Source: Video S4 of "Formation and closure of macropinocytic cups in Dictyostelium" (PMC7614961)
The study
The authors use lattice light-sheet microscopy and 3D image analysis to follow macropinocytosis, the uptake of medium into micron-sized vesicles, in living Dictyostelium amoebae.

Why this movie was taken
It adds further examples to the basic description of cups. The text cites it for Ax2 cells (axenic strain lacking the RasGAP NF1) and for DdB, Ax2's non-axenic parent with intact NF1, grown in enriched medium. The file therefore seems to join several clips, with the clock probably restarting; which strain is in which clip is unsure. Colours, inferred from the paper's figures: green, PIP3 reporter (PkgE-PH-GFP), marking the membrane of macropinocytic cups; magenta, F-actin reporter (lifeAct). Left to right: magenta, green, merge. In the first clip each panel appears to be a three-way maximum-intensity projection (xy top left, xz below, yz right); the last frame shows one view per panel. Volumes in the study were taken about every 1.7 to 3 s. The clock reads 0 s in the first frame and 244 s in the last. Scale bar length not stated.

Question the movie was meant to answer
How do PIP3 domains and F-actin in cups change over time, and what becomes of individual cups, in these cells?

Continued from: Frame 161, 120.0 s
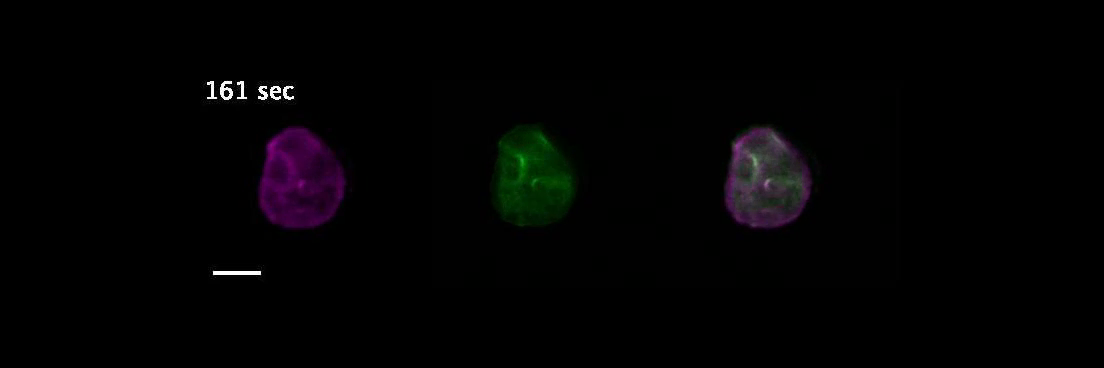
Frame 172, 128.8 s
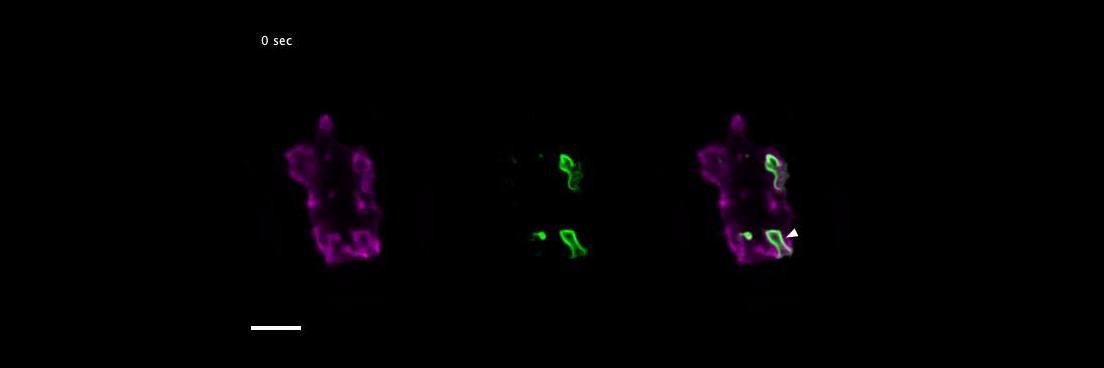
DdB cells, with NF1 intact, still build well-defined cups, so the RasGAP limits this system rather than abolishing it. The Ax2-like contrast remains tentative, since the earlier clips named no strain and the last cell's large domain was still unsealed when its clip ended.

The new cell carries several actin-rich protrusions, but PIP3 marks only some of them. On one flank, a PIP3-lined pocket narrows into a folded tail. At the broad end, a flask-shaped cup has an expanded inner chamber and two walls running toward the cell margin, with F-actin around them. A smaller PIP3 spot with a thin tail lies across from it, perhaps a collapsed cup or a young vesicle. The opposite lobe and the terminal spike hold actin with almost no PIP3, so they are probably pseudopods.

The white arrowhead marks the flask as a base closure: its walls should join deep inside, rather than at the lip. In this study, stretching and delamination of cup membrane is the proposed cause. No closure is visible yet.

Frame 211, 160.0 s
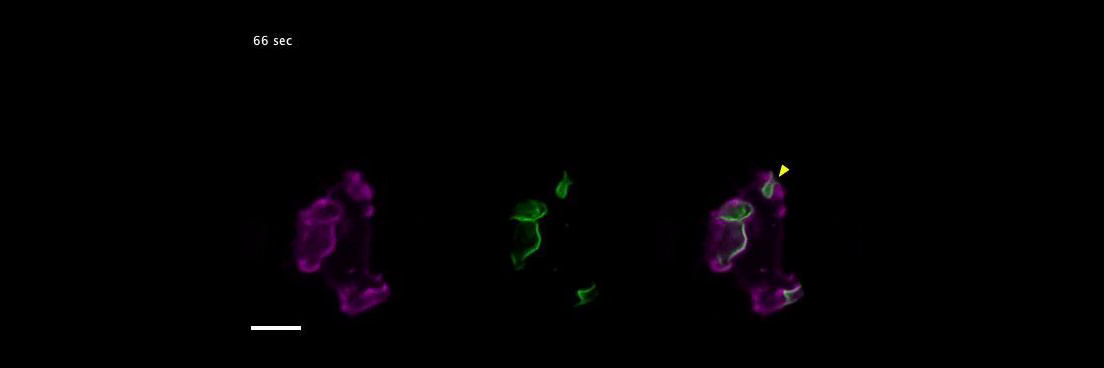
One DdB cup site closes three times in half a minute, twice at its base and then at its lip. The flask pinches by 3 s on the clock, leaving a small ring inside that soon loses PIP3. PIP3 left at the margin regrows into a second cup, which stretches into a narrow finger by 20 s. At 24 s a bead separates from the finger's tip, marked as a base closure, and is PIP3-poor but actin-rich by 27 s. The flared outer part closes over the next few seconds, marked as a lip closure, giving an oval vesicle with a short tail by 31 s. In other work too, PIP3 left by a base closure can spawn further macropinosomes (PMC7616836).

The oval keeps strong LifeAct to about 42 s after most PIP3 has gone, and loses it by 56 s. Actin-first loss is therefore not universal, and the order alone cannot separate sealed from failed cups. The flank pocket also closes and shrinks; a second small compartment forms outside it at 41 s, and both fade.

From about 42 s, PIP3 ignites on the opposite flank and at both ends. The flank domain becomes an oval compartment beside a broad curved wall, and a yellow-marked pocket narrows near the margin.

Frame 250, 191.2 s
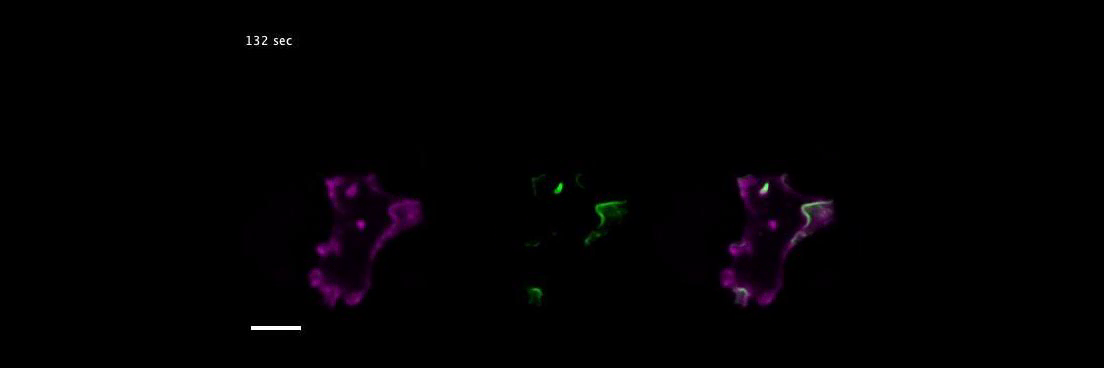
The DdB cell now seals cups repeatedly at several sites, so intact NF1 does not prevent fast, productive uptake. The pocket marked at 66 s on the clock moves inward and loses its PIP3 by 73 s; an actin-rich internal spot at 76 s may be its remnant. At the next yellow mark, a bent PIP3 wall becomes a closed teardrop by 83 s, its tail pointing to the margin, as expected if the lips met. It shrinks, and PIP3 is gone by 110 s. A third marked cup, at the same end of the cell, closes from a hook into an oval by 110 s, compacts and disappears by about 122 s.

The broad flank wall also folds into a closed triangle beside the oval. Both sink inward; the triangle gives way to small PIP3 rings that fade by 132 s, whereas intense actin replaces the oval. Actin and PIP3 removal therefore vary between vesicles, even within one cell.

A fourth yellow-marked cup, at the opposite end, closes at 120 s and compacts. The white-marked flank, a base closure by the authors' key, breaks into small rings at 114 to 119 s, probably shed vesicles; by 132 s, a broad open PIP3 wall occupies that protrusion.

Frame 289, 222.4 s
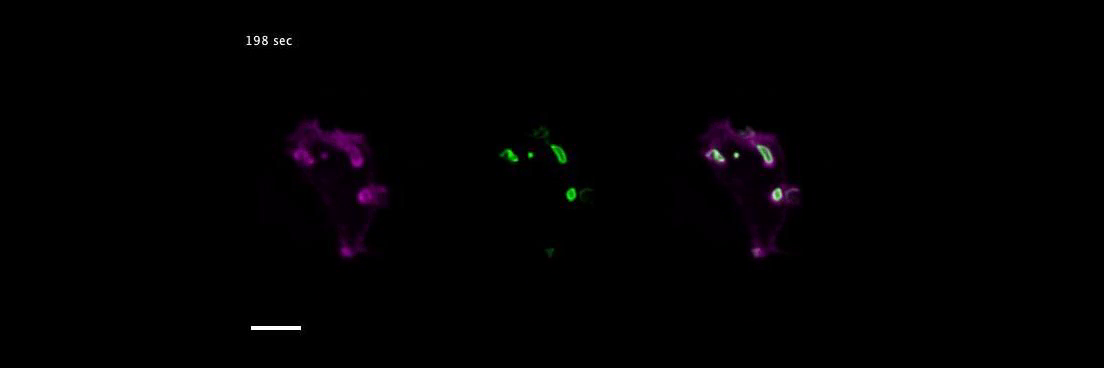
The DdB cell makes another base closure after a lull in PIP3 signalling, and this one is easy to follow. At the white-marked flank, a PIP3-lined cup with a curved base at 188 s on the clock becomes, by 195 to 198 s, a small closed ring inside the margin. A faint PIP3 arc remains on the actin-rich lobe outside it. Walls joining deep in the cup, with the outer part left on the surface, would give this split; it fits the delamination idea, though detachment from the scaffold is not seen directly.

Earlier, the broad wall folded into an actin-rich triangle with a tail by 144 s, then compacted and lost most PIP3 by 154 s while its actin stayed intense, like the oval before it. A ring in the upper lobe did the opposite, keeping bright PIP3 with little actin. A cup at the narrow end also closed by about 147 s and shrank.

PIP3 is weakest everywhere at about 173 s, then re-ignites at several sites near the broad end. There a U-shaped cup, marked as a lip closure from 190 s, narrows into an apparently closed loop. The opposite end tapers, so the cell is probably polarising.

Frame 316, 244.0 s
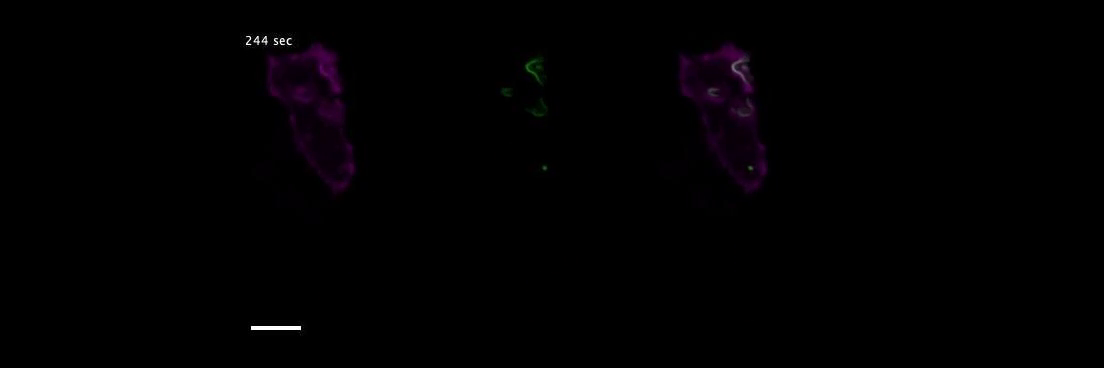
The DdB cell empties its PIP3 domains almost together, then re-ignites signalling at its advancing front, in line with the polarity I suspected. On the flank, the PIP3 arc outside the base-closed ring forms a second ring beside the first by 205 s on the clock. One cup therefore probably gave two macropinosomes, sealing deep first and then nearer the lip, as at the site followed at the start of this clip. Both shrink and fade by about 229 s, leaving at most a small spot. The compartments near the broad end also compact and lose PIP3.

Meanwhile, an actin-rich lobe with almost no PIP3 extends from the broad end at 214 s. A PIP3 arc appears at its tip by 217 s, becomes a small bright compartment by 222 s and is almost gone by 227 s, a cycle of about ten seconds. After a second lull near 229 s, a long PIP3 line forms along the front's edge. By 244 s this bends into an open cup with smaller arcs behind, while flank spikes retract and the rear moves forward. Pseudopod actin probably provides a site for the next cup, which has not yet closed.

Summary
Dictyostelium amoebae drink by raising actin walls around PIP3-rich membrane and sealing them. In the first clip, titled complex cup closure (clip clocks throughout), a flat ventral sheet of PIP3 and F-actin broke up while a PIP3 crescent elsewhere on the same cell grew from 13 to 15 s into one deeply folded cup by 32 s. It split into several compartments at 34 to 39 s; these mostly lost actin, then PIP3, and had faded by about 66 s. New PIP3 sites on the surface were still open at 68 s.

In the second clip, one compartment probably sealed. A smaller marked cup flattened from 119 s, lost most PIP3 by 135 s and its actin by 153 s, while a larger domain spread over the cell and remained unsealed at 161 s.

The DdB cell sealed cups repeatedly. One site closed twice at its base (3 and 24 s) and then at its lip (about 29 to 31 s). Further closures were marked at the lip (83, 110 and 120 s) and the base (188 to 198 s). PIP3 ebbed near 173 and 229 s, then re-ignited, giving an open cup at the advancing front at 244 s. That cup narrowed into a closed-looking loop by about 253 s; the file ends at 272 s.

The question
Partly answered. PIP3 lines the cup interior while F-actin supports its floor, walls and rim (first clip, 27 to 32 s). Cups can split into several vesicles (34 to 56 s), seal at the base or lip, give several vesicles in turn (DdB, 3 to 31 s and 188 to 205 s), or flatten without an enclosed ring (second clip, 119 to 153 s). Actin left first-clip vesicles before PIP3, both fell together in the second clip, and several DdB vesicles lost PIP3 first, so the order alone does not reveal fate. Sealing is inferred from shape, since no fluid marker is shown, and in the first clip the volume edge cuts the cup from about 32 s. The earlier clips' strain is unstated. Their large domains, and the ventral PIP3 sheet, suggest cells lacking NF1, because ventral PIP3 patches were absent from the wild-type strains tested elsewhere (PMC5154761). These few cells still do not test NF1's role.

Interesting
1. Actin-rich bulges gained PIP3 only later (second clip, 62 to 76 s; DdB, 214 to 217 s). This agrees with the report that new cups start as small PIP3 spots where actin is already polymerising (PMC7616836), although PIP3 then organises the actin ring. Moderately sure; weak early PIP3 could be missed. Image active Ras with actin, and briefly block PI3-kinase or Arp2/3.

2. One domain spread as the marked cup failed, and DdB domains dimmed almost together before re-igniting. Domains may compete for shared signalling components, or simply for reporter. Low to moderate confidence. Vary reporter level, or activate Ras locally with light and watch distant cups.

3. Vesicles differed in whether actin or PIP3 went first. In DdB, vesicles from both base and lip closures at one site lost PIP3 first (24 to 56 s), so closure route alone is unlikely to set the order; vesicle size, position or strain might. Low confidence, from few vesicles. Add a fluid dye to time sealing, follow actin, PIP3, PI(3,4)P2 and Rab5 on each vesicle, and compare strains.

